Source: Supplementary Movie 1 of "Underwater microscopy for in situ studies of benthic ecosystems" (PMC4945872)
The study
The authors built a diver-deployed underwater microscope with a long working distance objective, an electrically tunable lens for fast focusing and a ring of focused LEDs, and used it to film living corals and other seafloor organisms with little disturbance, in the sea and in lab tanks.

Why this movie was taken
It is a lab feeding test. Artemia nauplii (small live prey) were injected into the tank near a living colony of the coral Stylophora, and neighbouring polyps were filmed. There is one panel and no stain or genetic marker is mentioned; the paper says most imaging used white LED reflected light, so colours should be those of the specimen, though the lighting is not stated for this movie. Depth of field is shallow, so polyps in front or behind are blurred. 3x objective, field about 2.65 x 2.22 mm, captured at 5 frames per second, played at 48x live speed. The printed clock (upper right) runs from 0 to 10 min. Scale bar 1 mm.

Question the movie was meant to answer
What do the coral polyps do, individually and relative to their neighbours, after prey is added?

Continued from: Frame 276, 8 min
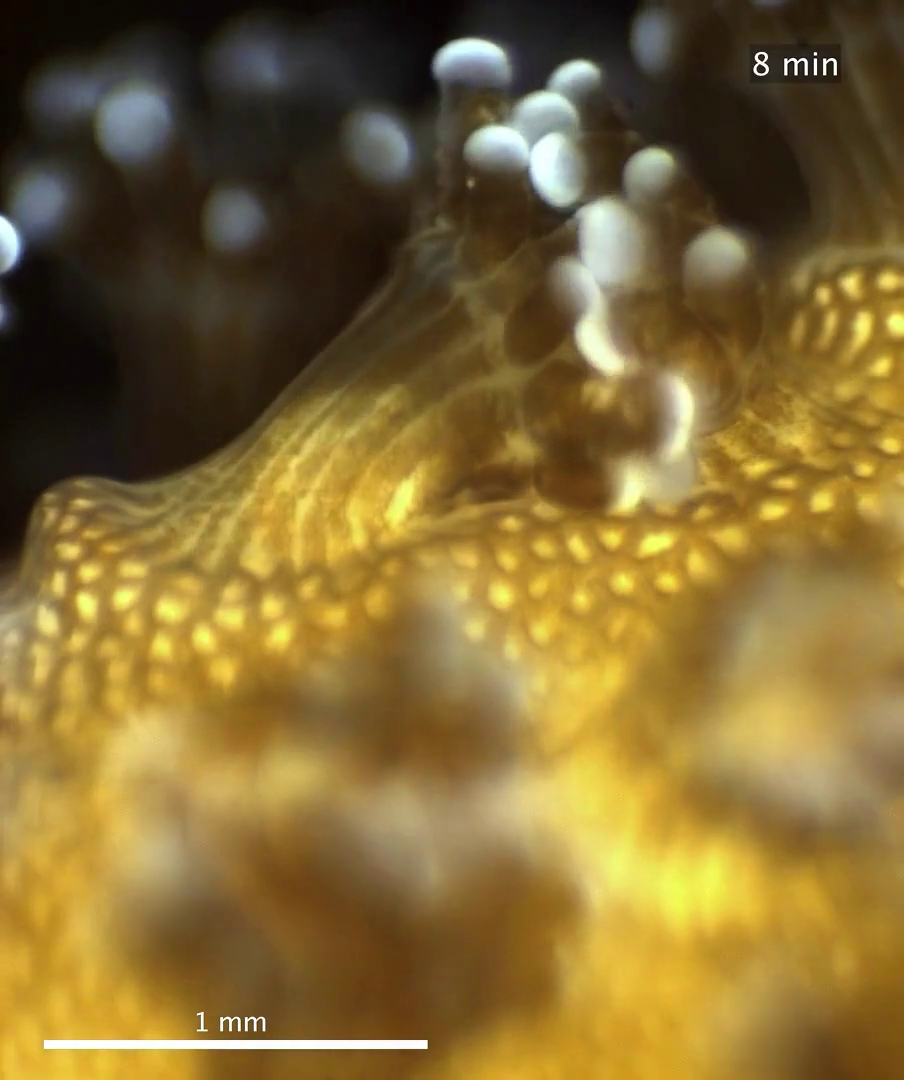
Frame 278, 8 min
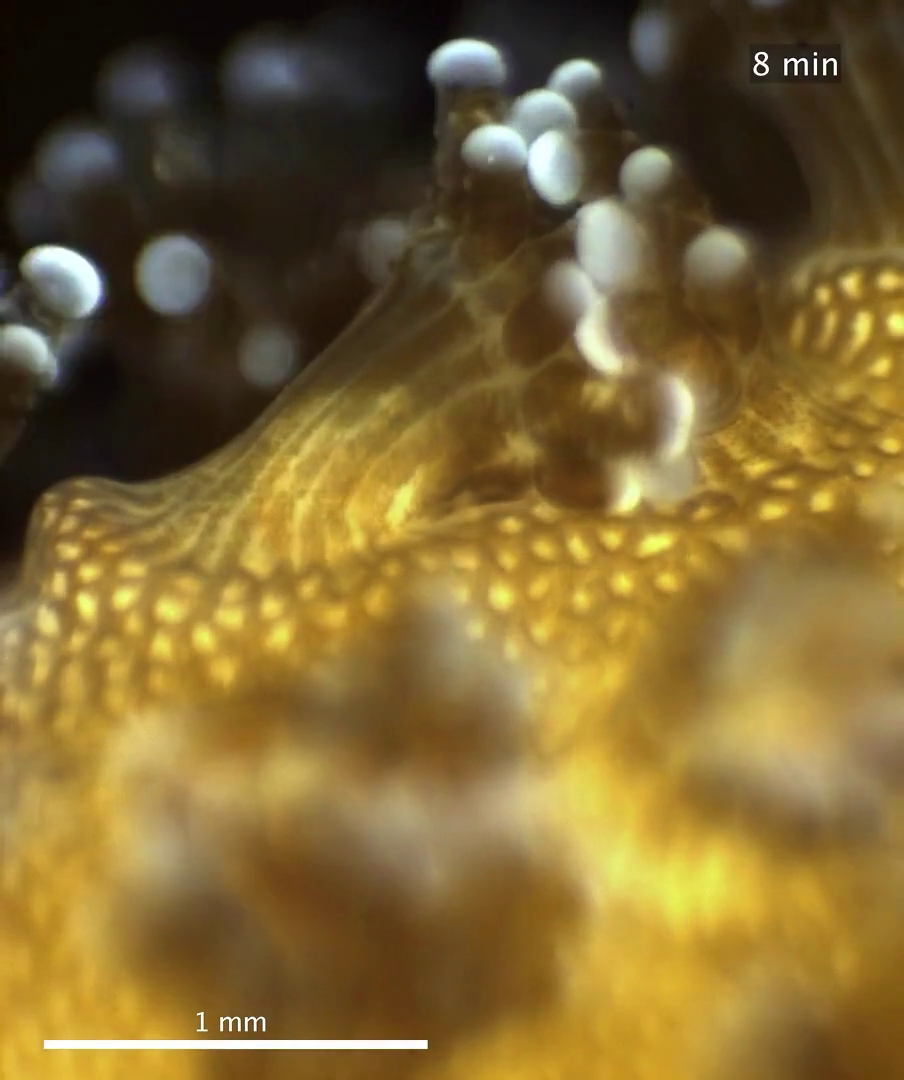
The polyps behind the pair now shift abruptly together, while the two crowns at the seam stay locked. After a quiet start, the tips of a blurred polyp behind the neighbor drop by roughly 0.25–0.4 mm in one jump lasting seconds at most, if tips are matched correctly. The polyp beyond the neighbor swings about 0.2 mm toward the pair at the same moment, bringing two tentacles into view. Filling or emptying the gut cavity would probably be slower, so retractor muscle contraction or a pulse of water fits better.

The shared timing weakens the earlier case for purely local control: touch, a nerve-net signal or flow could all move several polyps at once. But the polyp beyond the neighbor made a similar swing near 5 min when the polyp behind did not drop, so coincidence is possible. The pair's stillness excludes colony movement, but not flow, since they brace each other.

The drop also uncovers a faint golden body, about 0.1 mm across, among the fallen polyp's tentacles. It is smaller than the held *Artemia*. It may have struck the polyp and set off the contraction, been hidden there already, or been pushed out of the mouth; in the related *Pocillopora damicornis*, polyps contract and discharge mucus from the pharynx after taking in bacteria (PMC9723675). The eye spots stay hidden, with no visible swallowing.

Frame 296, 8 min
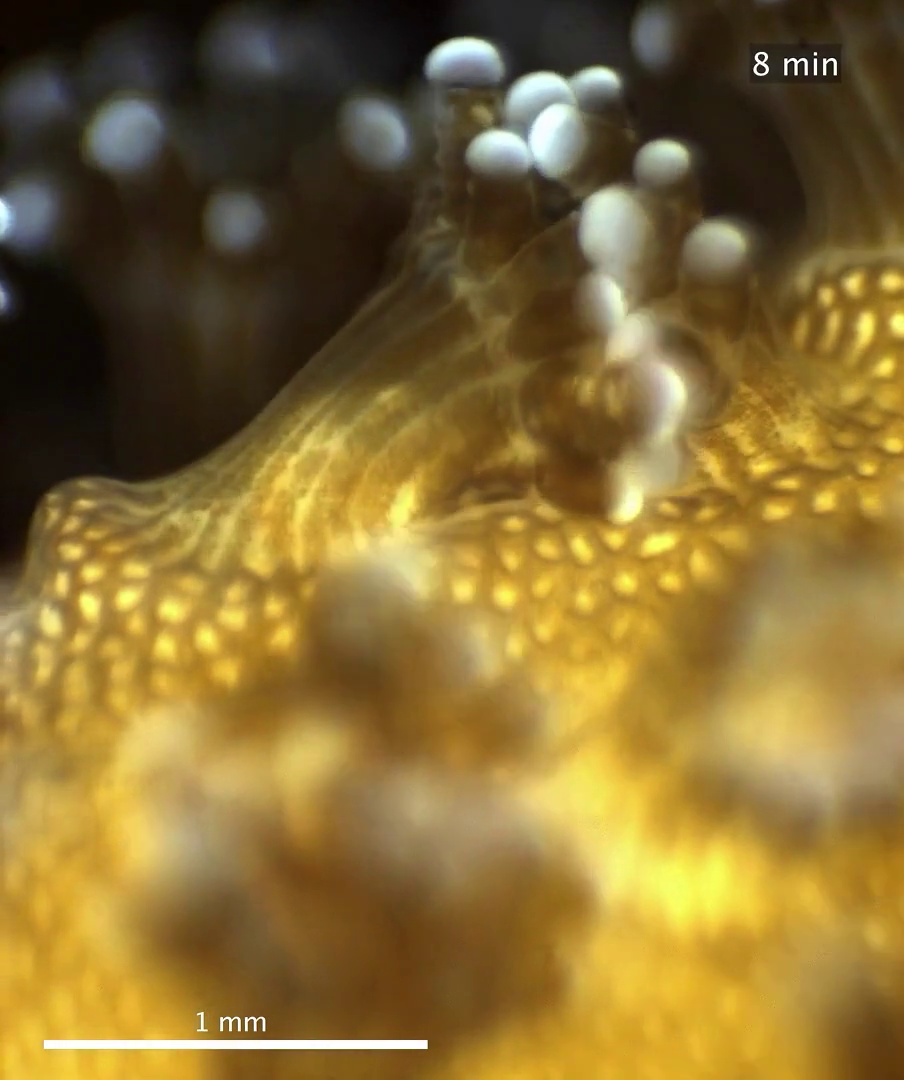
The polyp behind the neighbor recovers from its sudden drop. Its tips climb together by about 0.3–0.35 mm, fastest at first and then slowing, while its blurred column lengthens beneath them. A quick fall followed by gradual re-extension fits brief retractor contraction, then muscle relaxation and refilling of the gut cavity. Passive recoil after a brief water pulse would probably finish sooner, so contraction gains support. The polyp beyond the neighbor swings away over the same period, by roughly 0.2 mm, until its tentacles nearly leave view. Their paired disturbance and recovery suggest a shared trigger, though a nerve-net signal and common touch or flow remain indistinguishable.

The golden body drifts slowly across the recovering crown and is hidden by the nearest tentacle as it rises, with a trace of it at that tip's outer edge by the end. The tentacles re-extend past it instead of closing on it, so it is not being treated as fresh prey.

At the seam, after little early change, a middle tip, probably the neighbor's, pushes about 0.1 mm toward the feeding polyp, displacing or covering the crescent-shaped tip. Upper tips barely shift, so the contact reorganizes locally. A blurred nearer polyp also raises a tentacle by about 0.2 mm. The *Artemia* remain hidden; their fate is still unresolved.

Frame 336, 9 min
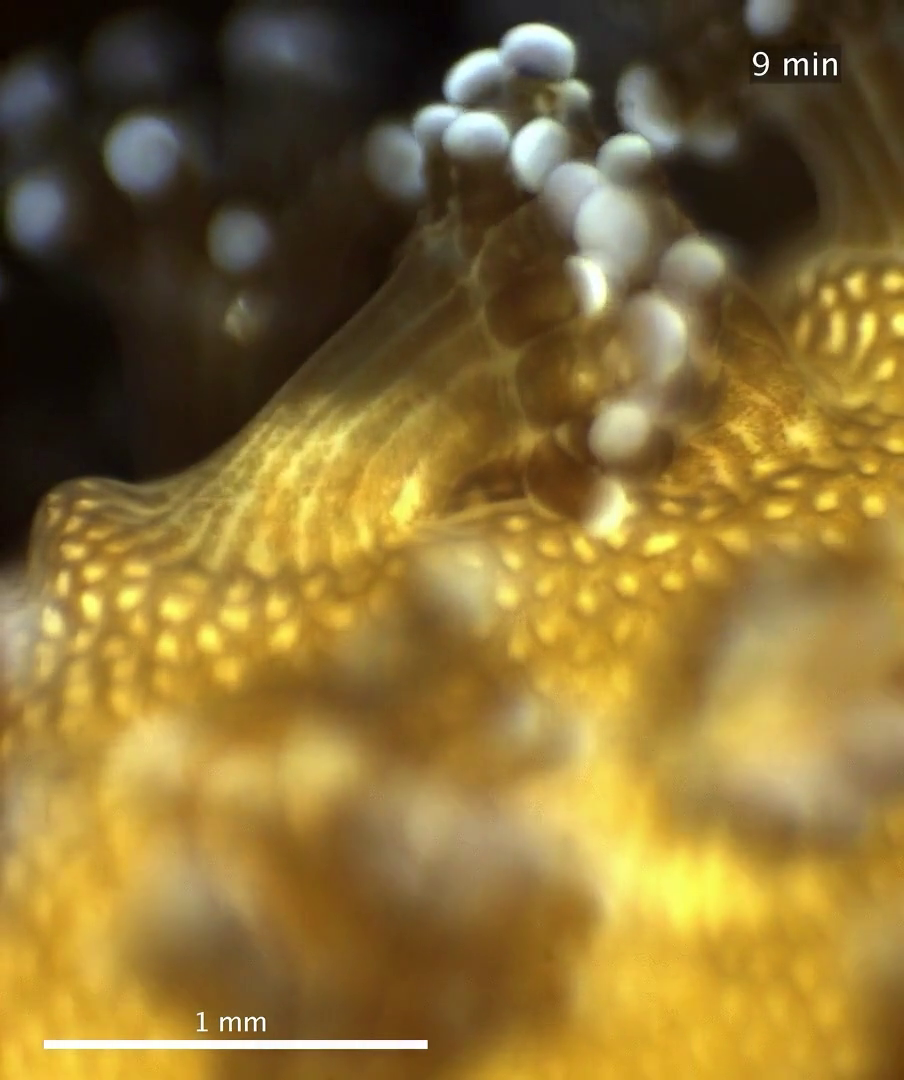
The neighbor reshuffles its upper crown rather than retreating, so its earlier yielding was not a withdrawal from the shared catch. Its topmost tip steadily swings back toward the feeding polyp by nearly 0.2 mm while another tip apparently crosses behind it and a third appears on the outer side. The column beneath hardly moves, and opposite movements within one crown fit separate tentacle muscles better than current.

The feeding polyp tightens the lower seam early. Its lowest tip moves about 0.1 mm inward, and a middle tip reorients over the previously exposed one, so that push was brief; both then largely hold. The large tip stays put, and no *Artemia* reappear, leaving their fate unknown.

The golden body, almost certainly the one uncovered at the polyp behind during its sudden drop, emerges from beside that polyp's nearest tip. It slides about 0.7 mm obliquely down between the tentacles and past the upper column in under a minute, nearly stopping once. A swimming nauplius would be far faster, and the tentacles do not close on it, so the polyp is probably shedding it: debris, a mucus clump or material ejected from its gut. Late on, a polyp beyond the feeding one brings tips into view.

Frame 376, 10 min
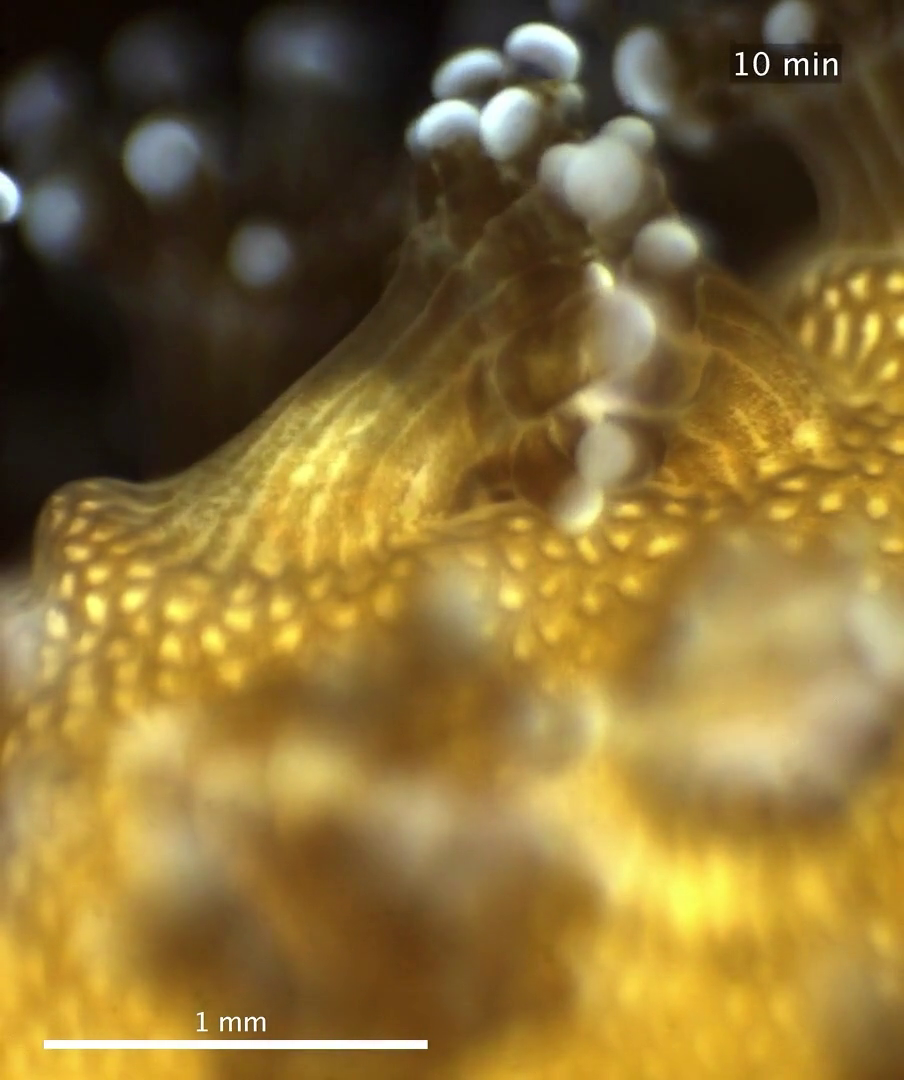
The feeding polyp keeps leaning into its neighbor along the seam. Its side and lower tips move about 0.06–0.09 mm toward the neighbor, mostly late, and faint mesentery-like lines show more clearly in its stretched outer wall. A coordinated advance fits bending of the column as well as separate tentacle movements. Its largest tip lifts about 0.13 mm, temporarily covering another tip.

The neighbor holds the contact, but one upper tip shifts away by about 0.1 mm. Its topmost tip flicks about 0.15 mm toward the feeding polyp midway through the interval, then returns gradually, as expected from brief longitudinal muscle contraction followed by relaxation and refilling. Bright golden tissue now fills much of its lower column.

The golden body slides on down past the column of the polyp behind, reversing its sideways drift, and leaves view uncaught, as expected of shed material or debris. No *Artemia* reappears. Over ten minutes the movie supports prey retention, probable enclosure and sustained contact between neighbors. Yet *Stylophora* polyps on the reef, in another movie of this study with no prey addition described, also bend together, press crowns for minutes and part. The contact may therefore be this habitual behavior rather than a feeding response. Swallowing, sharing and deliberate cooperation remain unproven, as does whether scent, touch or nerve-net signals link the polyps.

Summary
*Stylophora* polyps share living tissue, and each can stretch and bend its fluid-filled column and tentacles with its own muscles. At 0 min one polyp already had several probable *Artemia* among its tentacles, at least two with a red eye spot, while its neighbor stayed bunched with no visible catch. The prey stayed put afterward, as expected if cnidae and mucus held them; one crept only about 0.1 mm inward over 3 min. From about 1 to 2 min the neighbor extended, then bent toward the catch, and from 3 to 6 min its tentacles reached in stages to the feeding polyp's crown. Slow extension fits filling of the gut cavity as muscles relax; quick tentacle swings fit muscle contraction. By about 7 min the feeding polyp had leaned back toward the neighbor, converging tentacles hid the prey, and the crowns met along a tight seam. That contact was reshuffled but lasted to 10 min, with no sustained recoil. Other polyps expanded at different times, except for one paired disturbance near 8 min.

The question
The movie answers this partly. Individually, polyps retain prey, extend, bend and move single tentacles. Relative to each other, two neighbors converge: the 2 min frame shows one polyp leaning toward the other's catch, the 5 min frame shows its tips there, and the 7 and 10 min frames show both columns inclined together with crowns pressed. Polyps elsewhere mostly keep their own timing. The movie cannot show that prey caused the convergence: prey were already held at 0 min, there is no matched prey-free control, and another movie of this study shows *Stylophora* polyps on the reef at night pressing crowns for minutes and parting, with no prey addition described. Hidden *Artemia* suggest enclosure, but swallowing, transfer and sharing are not visible.

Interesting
1. The neighbor bent toward food it had not visibly caught. The bending is clear; guidance by scent, touch or nerves is a guess, and it may be the habitual contact seen on the reef. One *Artemia* trailed its hind end toward this polyp, so touch is a real alternative. Prey extract released from a fine pipette, compared with seawater released at the same flow, would test scent, and cutting the tissue between polyps would test internal signaling.

2. Bright golden, granular material spread up the neighbor's column, from roughly a tenth of its lower part at 3 min to about half by 8 min, and stayed. It could be mesenterial tissue preparing for digestion, gut contents, or symbiont-bearing tissue changing shape. My confidence is low, because bending also changes how light passes through the wall. Fluorescently labeled prey and optical sectioning could separate these, and show which polyp receives the food.

3. Near 8 min a polyp behind the pair dropped and one beyond it swung, then both recovered gradually. The drop uncovered a golden body about 0.1 mm across within the crown, which then slid over the tentacles and down past the column for over a minute and was not caught. The polyp may have contracted because the body touched it, or expelled it; neither is shown. A shared nerve-net signal is uncertain, because flow, touch or coincidence could explain the pairing. Tracer particles would expose flow, touching one polyp while filming others would measure signal spread, and a closer view of the mouth would show any ejection.

